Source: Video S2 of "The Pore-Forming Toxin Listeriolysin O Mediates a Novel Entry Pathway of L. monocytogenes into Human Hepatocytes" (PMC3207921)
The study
The authors test what LLO does to the plasma membrane of cultured human HepG2 hepatocytes, and whether it plays a part in the uptake of bacteria or coated beads.

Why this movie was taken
It belongs to a live assay of membrane perforation at 37°C, pH 7.4. The caption lists no toxin, only HepG2 cells in calcium-free medium (label "Calcium Free"); companion movies add 0.5 nM LLO. Calcium is left out because cells use its influx to reseal damaged membranes. This is the fluorescence channel; Video S1 is listed as phase contrast of the same condition. The buffer contains 4 µM ethidium homodimer, a membrane-impermeant dye, weakly fluorescent in solution and brighter when bound to nucleic acids inside perforated cells. Single panel, 100X objective. The methods give one image every 10 s for about 38 to 40 min, played 198 times faster than real time; the file has 115 frames, so the interval between frames here is unsure. No clock or scale bar is seen.

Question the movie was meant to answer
How much dye fluorescence appears in cells kept in calcium-free medium without added toxin, and does it change over time?

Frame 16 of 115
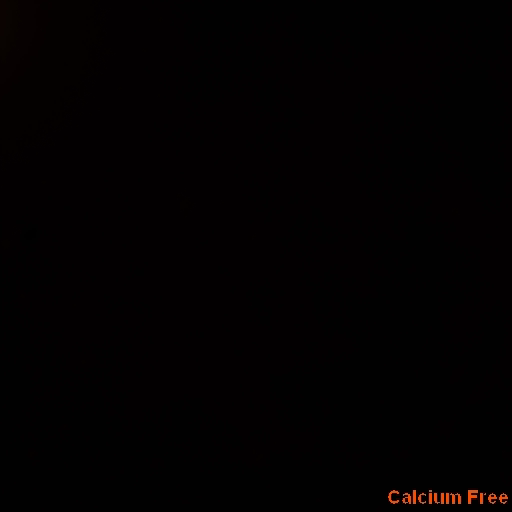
HepG2 hepatocytes keep the buffer out with a cholesterol-containing plasma membrane, and this assay reads whether that barrier holds. Ethidium homodimer is too large and too highly charged to cross an intact bilayer, so it stays outside, only weakly fluorescent. If the membrane is breached, the dye diffuses in, binds RNA and DNA, and brightens, usually most strongly in the nucleus. LLO would cause such a breach by binding membrane cholesterol and assembling into large pores, but no toxin is listed here. In other cells, calcium entering through a wound triggers repair, including lysosome exocytosis and removal of damaged membrane (PMC4814109). Without external calcium that trigger is missing, so even small spontaneous wounds could stay open and let dye accumulate. The movie therefore tests whether calcium withdrawal alone makes these cells leaky.

No nucleus or cell body in the field stands out, which fits intact membranes. The companion phase-contrast movie shows that a HepG2 colony fills about two-thirds of this field. Two faint changes build up from the opening frames. The colony gains a trace, shapeless haze, earlier and more strongly than the cell-free medium beside it. It could be dye on or in cells, or cell background light, and it stays near 1% of the display range. A glow also grows at one corner of the field, over cell-free ground. In phase contrast a rounded, halo-edged body, probably a cell or part of one, pushes in from outside at that corner, so it is the likely source.

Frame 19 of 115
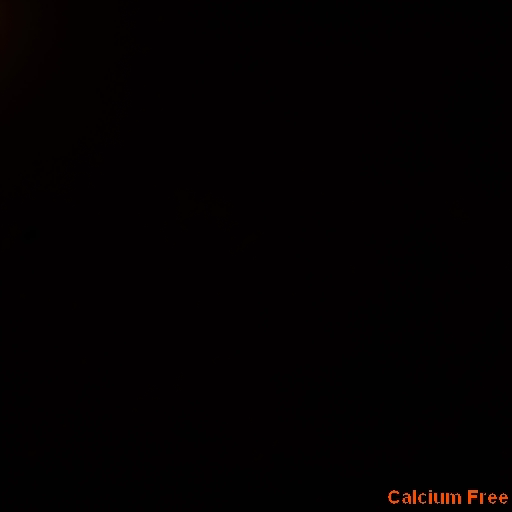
A rounded body at the field's edge, probably a cell or part of one stained with ethidium homodimer, supplies more and more light, while the colony within the field still keeps the dye out. The corner glow gains about half of its strength again in these three frames and spreads inward, which rules out fixed uneven background. In the companion phase-contrast movie the body's halo advances into the field over the same frames. Dye leaking in and binding RNA and DNA could raise the signal, but a stained body moving or swelling toward the field would do the same, and the two cannot be separated here. With no toxin listed, a breach would reflect a cell already dying or a spontaneous wound left unsealed without calcium.

A very faint, irregular patch within the field also becomes slightly more apparent. It lies at the border between two cells and has no nuclear outline, so it may be scattered light, background or trace dye binding; I would not call it a perforated cell. No nucleus has lit up, so calcium withdrawal has not caused general leakiness here so far.

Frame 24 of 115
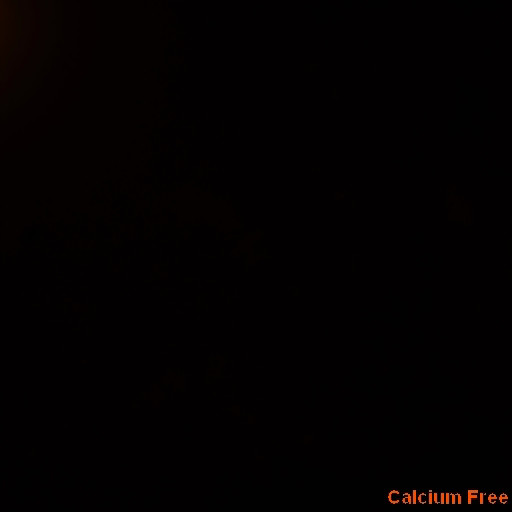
The presumed stained cell at the field's edge goes on brightening in small, even steps with no plateau. This fits a membrane that stays open to ethidium homodimer, since resealing would stop dye entry, although dye already inside could go on binding RNA and DNA for a while. It fits equally well a stained body coming closer, because in the companion phase-contrast movie its rounded halo is still pushing into the field. No nuclear outline is visible, so the breach itself is inferred.

The colony within the field shows no comparable entry. The central patch broadens slightly, and a few equally dim patches emerge at separate, fixed places, including near the opposite side. Their persistence suggests a real but tiny rise, perhaps trace dye on or between cells, or dye taken up by endocytosis; scattered light from the brightening corner could contribute. With no nucleus lit, most membranes here probably still hold without calcium.

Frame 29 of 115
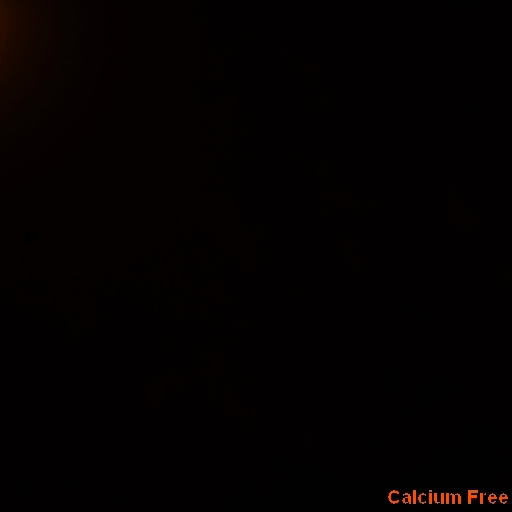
The presumed stained cell at the field's edge brightens faster than before: its glow gains about 60% in five frames and reaches further inward without levelling off. In the companion phase-contrast movie the rounded body reaches its furthest intrusion over these frames, and a brighter structure appears just inside the field's edge. Movement or swelling of a stained, probably damaged cell toward the field is therefore a strong candidate for part of the rise. Ethidium homodimer may also still be entering and binding RNA and DNA, but the pace of this glow cannot be read as the size of a leak.

Within the field, cells still show no nuclear staining. The dim patches spread and partly merge; several lie along borders or gaps between neighbouring cells, and none takes the shape of a nucleus. A rise this broad and shapeless favours scattered light or trace dye on and between cells over dye entering individual cells, although endocytic uptake remains possible. So far, calcium-free medium alone has not produced detectable perforation in these cells.

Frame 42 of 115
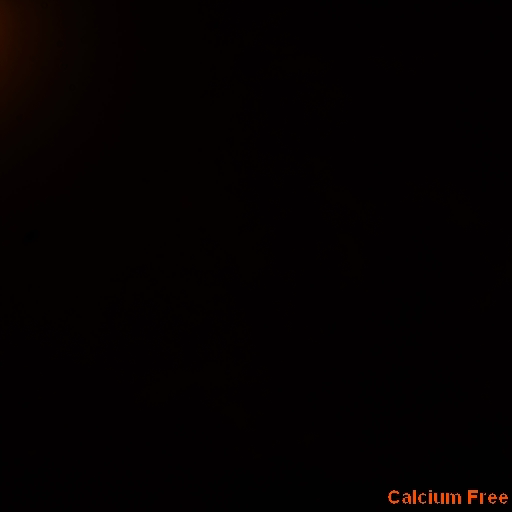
The HepG2 cells within the field still keep ethidium homodimer out. No nucleus or cell body has lit up, so well over a third of the way through the movie, missing calcium alone has not produced detectable perforation here.

The glow of the presumed stained cell at the field's edge climbs for only two more frames and then stays level. In the companion phase-contrast movie its rounded border also stops advancing and holds its place. The matched halt suggests that much of the earlier rise came from the body moving or swelling into view. Dye binding may also be nearing saturation of the accessible RNA and DNA, or be balanced by bleaching; calcium-triggered resealing is the less likely reason in this medium.

The dim patches elsewhere flicker between neighbouring frames but stay at the same places and, on average, hold or slightly exceed their earlier level. Several coincide with gaps and borders between cells, so trace dye between or on cells, or light scattered there, explains them better than dye inside nuclei.

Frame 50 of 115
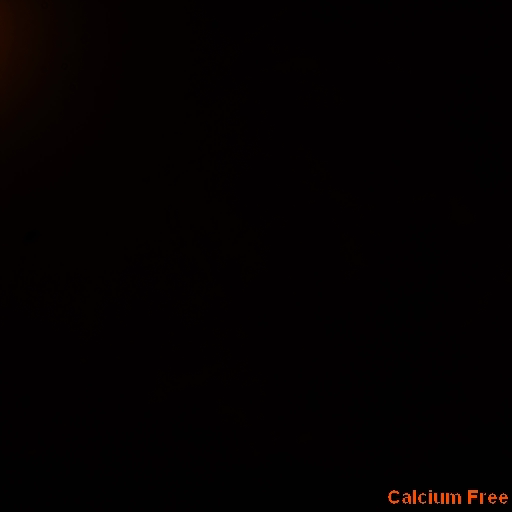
The HepG2 cells within the field continue to exclude ethidium homodimer: no nucleus or cell body has brightened, although the movie is now over 40% through. Their membranes apparently hold without external calcium, at least to the sensitivity of this display.

The presumed stained cell at the field's edge has begun to lose signal. Its glow stays centred on the same place, falls by roughly a sixth and reaches less far inward, and the faint patches over the colony weaken with it. The body's border has barely moved in the companion phase-contrast movie, so withdrawal alone does not readily explain the loss. Bleaching is one likely cause, as is loss of nucleic acid from a dying cell; a change in focus or in the body's height above the glass could also contribute. The fall does not show resealing, because closing the membrane would trap bound dye rather than remove it.

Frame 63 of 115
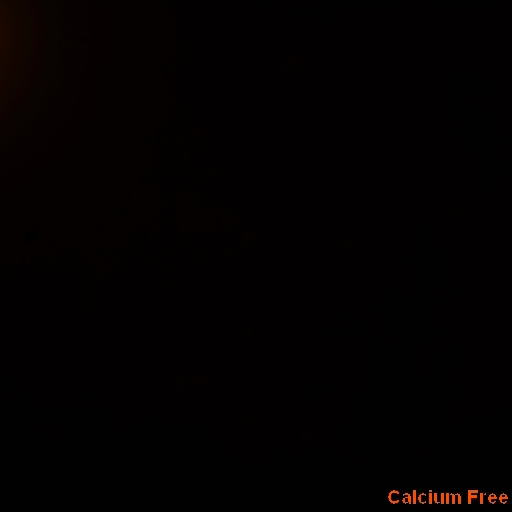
The HepG2 cells within the field still exclude ethidium homodimer past the movie's midpoint, with no nucleus or cell body lit. Any small wounds that opened without calcium have therefore let in too little dye to detect here.

The presumed stained cell at the field's edge goes on fading and has lost over a fifth of its signal since the last note. In the companion phase-contrast movie its rounded border now draws back slightly toward the edge, so a stained body leaving or shrinking could account for part of the loss. The faint patches elsewhere also thin out, including those far from this cell. A shared decline fits bleaching, weaker excitation or focus drift, but less light scattered from the corner would also dim them, so the patches do not settle the cause. None of this shows membrane repair. No cell within view has followed the edge cell in brightening.

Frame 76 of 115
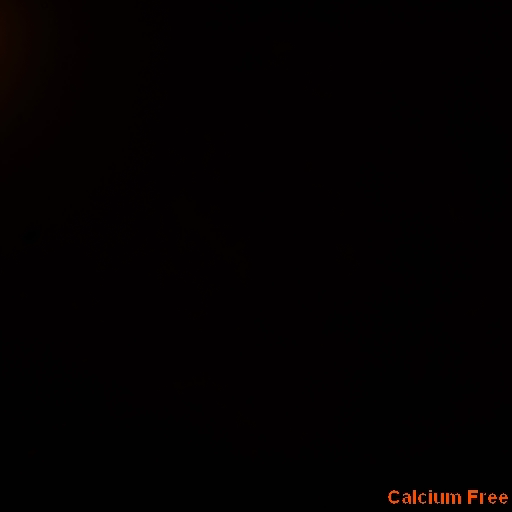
The HepG2 cells within the field still exclude ethidium homodimer about two-thirds of the way through the movie, with no nucleus or cell body lit. A wound left unsealed without calcium should let dye build up on RNA and DNA over time, so the lack of any progressive staining suggests that lasting breaches are rare or absent here, within the sensitivity of this display.

The presumed stained cell at the field's edge fades steadily, losing about another sixth of its signal. Its rounded border withdraws further in the companion phase-contrast movie, so its glow and its intrusion into the field have now grown and shrunk together. That ties the glow to this body rather than to the lamp alone, but leaves its history of dye uptake uncertain; bleaching may add to the fall. The central haze also thins. What stays brightest is an elongated strip at the border between two cells, not a nucleus.

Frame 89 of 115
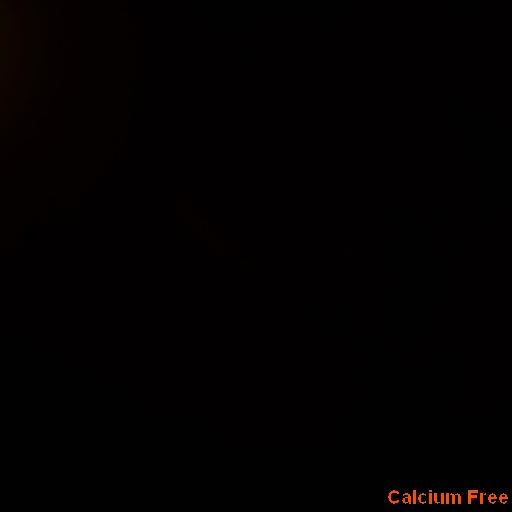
The HepG2 cells within the field still exclude ethidium homodimer more than three-quarters of the way through the movie; no nucleus or cell body has lit up. The cells' barrier apparently does not weaken with longer time in calcium-free medium, at least as far as this dim display can show.

The presumed stained cell at the field's edge loses about another sixth of its signal while its border goes on withdrawing in the companion phase-contrast movie. A cell newly opening to the dye should gain signal, so this fading gives no sign of fresh entry, and since resealing would not readily remove bound dye, it is not evidence of repair either. The cell-free medium is now darkening more than the colony far from the corner, so part of the trace haze belongs to the cells themselves, as surface or endocytosed dye or natural cell fluorescence. The thin strip between two cells persists.

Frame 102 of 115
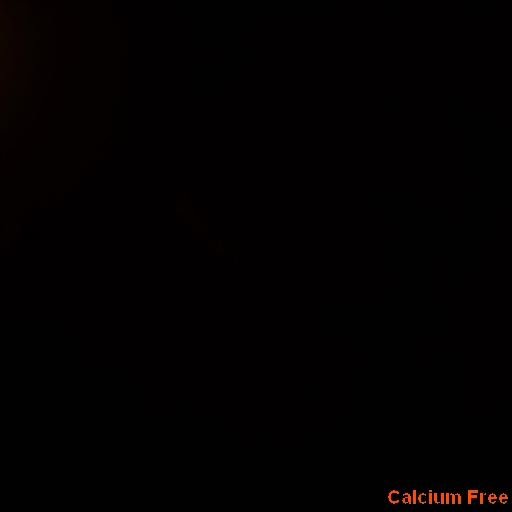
The HepG2 cells within the field still exclude ethidium homodimer with nearly nine-tenths of the movie gone: no nucleus or cell body has lit up, and in phase contrast the colony stays in place with its cells neither swollen nor ruptured. Holding back the dye this long suggests that the resting membrane is seldom breached, or that stored calcium still supports some repair. It does not show that the cells could reseal a real wound, because no wound is seen here to test that.

The presumed stained cell at the field's edge goes on fading, by a little over a tenth, as its border slips further out of the field; the strip between two cells also thins. Both changes are small but steady, and they run opposite to what new dye entry would produce. Withdrawal of the body and bleaching are the simplest explanations.

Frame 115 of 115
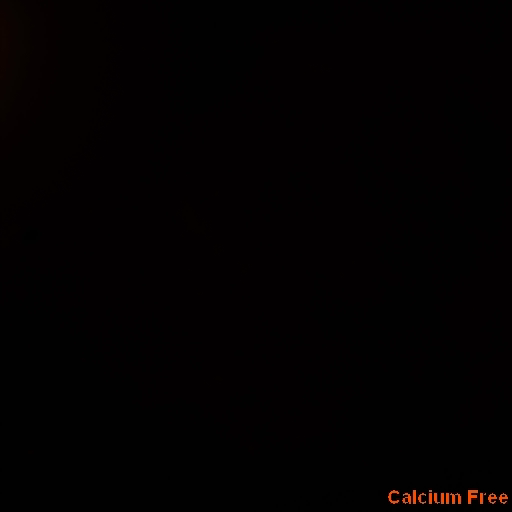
The HepG2 cells within the field exclude ethidium homodimer to the end of the movie: no nucleus or cell body ever lights up. The presumed stained cell at the field's edge loses nearly another fifth of its glow over this last interval, and about two-thirds since its peak, as its rounded border retreats toward the edge in the companion phase-contrast movie. The strip between two cells shrinks to a trace. A faint haze still marks the colony against the darker cell-free medium, at about 1% of the display range.

Calcium-free medium without added toxin therefore gives a very low dye baseline that does not build up over time. This makes the movie a useful control. In the companion movie with LLO in the same medium, the colony starts with a similar faint haze, then its cells fill with dye and several nuclei become strongly stained, so calcium withdrawal alone is an unlikely cause of that staining. Cells here probably stay sealed because nothing is making holes, but brief or tiny leaks could escape this dim display.

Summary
HepG2 hepatocytes keep ethidium homodimer outside with an intact plasma membrane. If the membrane opens, the dye should enter, bind RNA and DNA, and light up the nucleus. Without external calcium, the usual trigger for resealing is missing, so lasting wounds should accumulate dye.

Within the field, no nucleus or cell body lights up from frame 1 to frame 115 (about 38–40 min if the file spans the whole recording; the times here are estimates). The companion phase-contrast movie shows a colony filling about two-thirds of the field, intact throughout, so the cells probably stay sealed. A diffuse glow at one corner grows from the opening frames to about frame 31 (about 10 min), stays level to about frame 43 (about 14 min), then loses about two-thirds of its strength by the end. In phase contrast a rounded, halo-edged body, probably a stained cell or part of one, pushes into that corner until about frame 29, holds, then withdraws. A trace haze over the colony rises early, is highest at about frames 31–43 and then declines slowly.

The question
Very little dye fluorescence appears in calcium-free medium without added toxin, and it does not build up over time. Frames 16, 50, 89 and 115 all lack stained nuclei. The colony's haze rises only to about 1% of the display range and later falls. The one strong change is the corner glow, which comes from the edge of the field over cell-free ground and cannot be counted as a perforated cell of the colony.

The movie answers the question for this field: it rules out strong or progressive staining of the colony, but one dim field cannot exclude trace leaks. It shows neither repair nor LLO's effect. The companion LLO movie in the same medium shows that the dye can report a breach: a similar faint early haze gives way to strongly stained cells and nuclei.

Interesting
1. The corner glow and the rounded body's reach into the field rise and fall together. A cell just out of view may have lost its barrier and moved, swelled or blebbed toward the field, with bleaching adding to the later loss. That the body supplies the light is fairly likely; when it was breached is unknown. Imaging a wider field in both channels would show the whole cell, and fewer exposures would test bleaching.

2. A faint, elongated strip outlasts the other patches, still just visible at frames 89 and 115. It lies on a phase-bright border between two cells, so it could be dye on facing cell surfaces, in the gap, or on debris carrying nucleic acid, or simply scattered light. Confidence in its place is fair and in its cause very low. Raw intensities, optical sections and nuclease treatment would separate these.

3. Dye exclusion lasts throughout despite the missing calcium. Resting cells may rarely be wounded, or internal calcium stores may support some repair. The lack of staining is fairly certain; its cause is not. Chelating intracellular calcium would test the stores, and a small laser wound in the same medium would test whether these cells can reseal at all.

